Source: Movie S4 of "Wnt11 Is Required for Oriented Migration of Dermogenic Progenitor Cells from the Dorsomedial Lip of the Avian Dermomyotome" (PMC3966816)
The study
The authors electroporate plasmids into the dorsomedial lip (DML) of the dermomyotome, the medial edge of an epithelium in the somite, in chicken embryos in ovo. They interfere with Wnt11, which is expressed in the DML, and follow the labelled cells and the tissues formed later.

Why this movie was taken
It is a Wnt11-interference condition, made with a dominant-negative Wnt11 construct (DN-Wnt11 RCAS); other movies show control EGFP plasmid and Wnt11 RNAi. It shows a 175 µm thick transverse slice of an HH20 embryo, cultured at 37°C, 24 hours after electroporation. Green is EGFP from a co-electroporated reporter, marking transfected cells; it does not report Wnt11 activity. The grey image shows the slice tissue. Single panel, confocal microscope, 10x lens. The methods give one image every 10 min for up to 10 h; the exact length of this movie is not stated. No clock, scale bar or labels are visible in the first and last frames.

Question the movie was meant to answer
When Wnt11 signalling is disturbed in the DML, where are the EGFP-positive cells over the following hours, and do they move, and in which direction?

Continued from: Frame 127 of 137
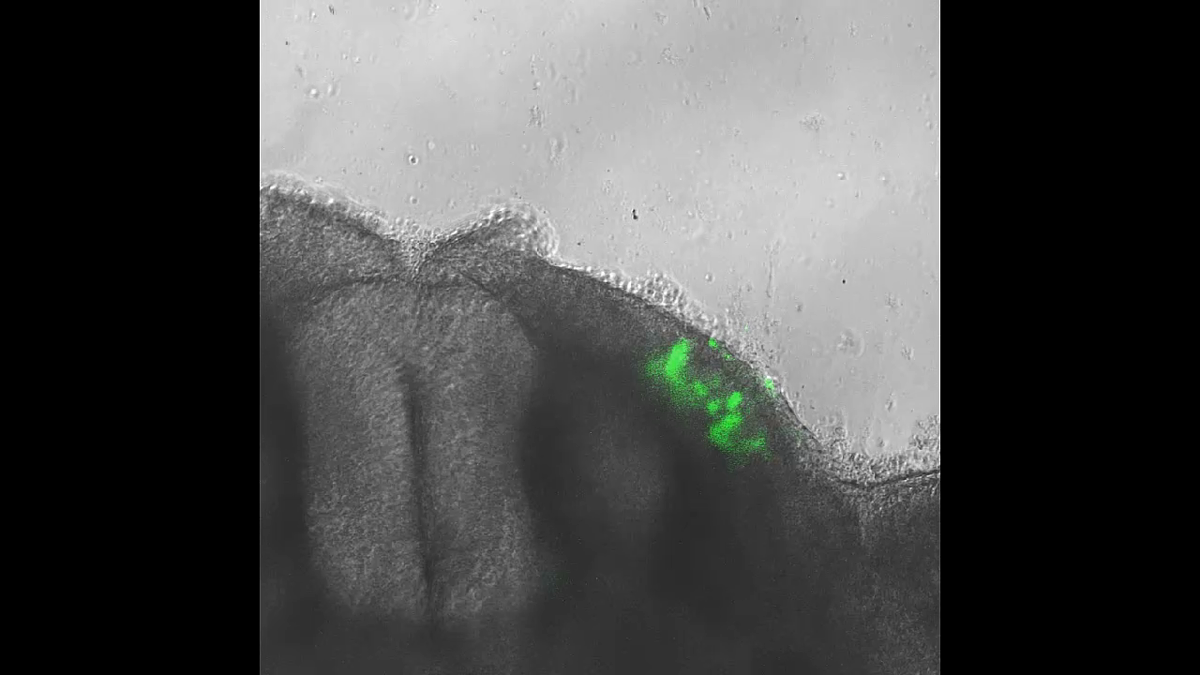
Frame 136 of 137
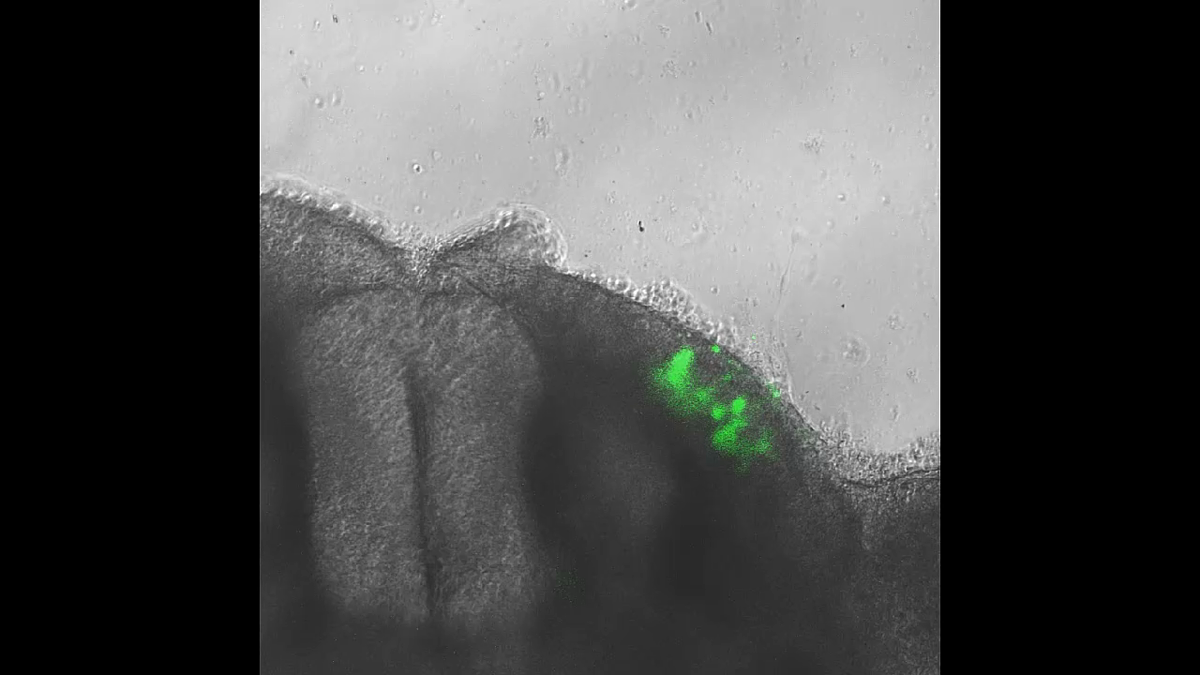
The transfected somite cells end the movie in the same order in which they began, though packed closer together, with no directed movement out of the probable DML. Over this interval they move slightly laterally and ventrally, mostly along with the ectoderm and the rest of the slice.

The medial group keeps its rod pointing toward the ectoderm, consistent with elongated epithelial cells. Its lower arm becomes more diffuse and the small body there less distinct, so that body's earlier clarity probably reflected focus or overlap, not a cell separating. Laterally, the small rounded cell remains apart from its partner, which shortens into a more compact body. That supports changing contacts between neighbours, with no division resolved. Faint specks beneath and outside the ectoderm may be fragments or noise, and none can be followed from the somite.

DN-Wnt11-treated cells therefore keep changing shape without visible collective migration. In a control EGFP slice from the same study, labelled cells spread under the ectoderm and over the dorsal neural tube, so slice culture does not by itself prevent such movement. The contrast fits a need for Wnt11, but it compares single slices that may differ in level, labelling and health.

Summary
The dermomyotome normally grows at its medial edge, the DML, whose descendants feed the dermomyotome and myotome; dermomyotome cells later also form dermis. Wnt11 can influence cell polarity and movement, which DN-Wnt11 should blunt. The transfected cells reshaped continually while largely keeping their order. At frame 1 they already spanned a dense medial group, probably at the DML, and scattered lateral and deeper cells. The medial group formed a crescent and sent a thin process toward the ectoderm (frames 36–49), withdrawn by about frame 52, while a neighbouring columnar cell rounded up and later rejoined the group. Labelled specks lay at the ectoderm from about frame 30, and more appeared by frame 83. The medial group curved around frame 102 and ended as a rod pointing toward the ectoderm; its sudden thickening at frame 108 coincides with a jump in image brightness. Meanwhile the labelled territory became about a quarter shorter, probably because the slice deformed. EGFP marks transfection only, so it cannot show how far Wnt11 activity fell. Most images are held for about three frames, so the file contains about 44 time points, roughly 7 h at 10 min each, which fits the stated limit.

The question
Largely answered for this slice. The EGFP-positive cells stay in the dorsal somite, in the medial group and the lateral and deeper cells, without sustained collective migration in any direction. From frame 1 to frame 136 they shift laterally and ventrally, but the neural tube and nearby ectoderm do too, by similar though unequal amounts. The medial group gains no ground toward the neural tube; if anything it ends slightly farther from the tube's dorsal wall. Slow or out-of-plane movement could be missed. Cells do extend, round and change contacts (frames 36–64, 108–136). The scatter at frame 1 shows that labelled cells lay beyond one compact lip, not how they got there. For comparison, in one control EGFP slice of the study (Movie S2) labelled cells clearly spread beneath the ectoderm and over the dorsal neural tube; in the Wnt11 RNAi slice (Movie S3) they do not visibly advance medially. This contrast supports, but with single slices does not prove, that disturbed Wnt11 signalling holds the cells back.

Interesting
1. The medial group's transient process (frames 36–49, about 40–50 min) could be a basal protrusion exploring the matrix beneath the ectoderm; chick somite cells send filopodia-like protrusions across this space (PMC4730126). In medaka, Wnt11 promotes dermomyotome protrusions (PMC9075960), so one here would mean an incomplete block or a Wnt11-independent process. I am fairconfident that it appears and disappears, less that tilt plays no part. Membrane-EGFP z-stacks with laminin staining would test this.

2. Labelled spots at the ectoderm (frames 30–136) could be transfected ectoderm, fragments, process tips or cells entering the subectodermal space. Their presence is clear; their identity is not. The lateral one slid about twice as far as the ectoderm beside it between frames 83 and 102, favouring a fragment or surface cell, yet a faint strand linked it toward a somite cell. The medial one moved with the ectoderm. Nuclear reporters, E-cadherin and laminin staining, and a death marker would separate these.

3. Dorsal tissue beside the midline rounds into a growing bulge, visible by frame 19 and largest at the end, while the neural tube's visible lumen becomes shorter dorsally. This unlabelled tissue over the neural tube could be cut tissue rounding up under tension, or continued growth; the lumen change may be focus. I am confident about the bulge, less about its cause. Untransfected slices with myosin inhibition and proliferation labelling would help.

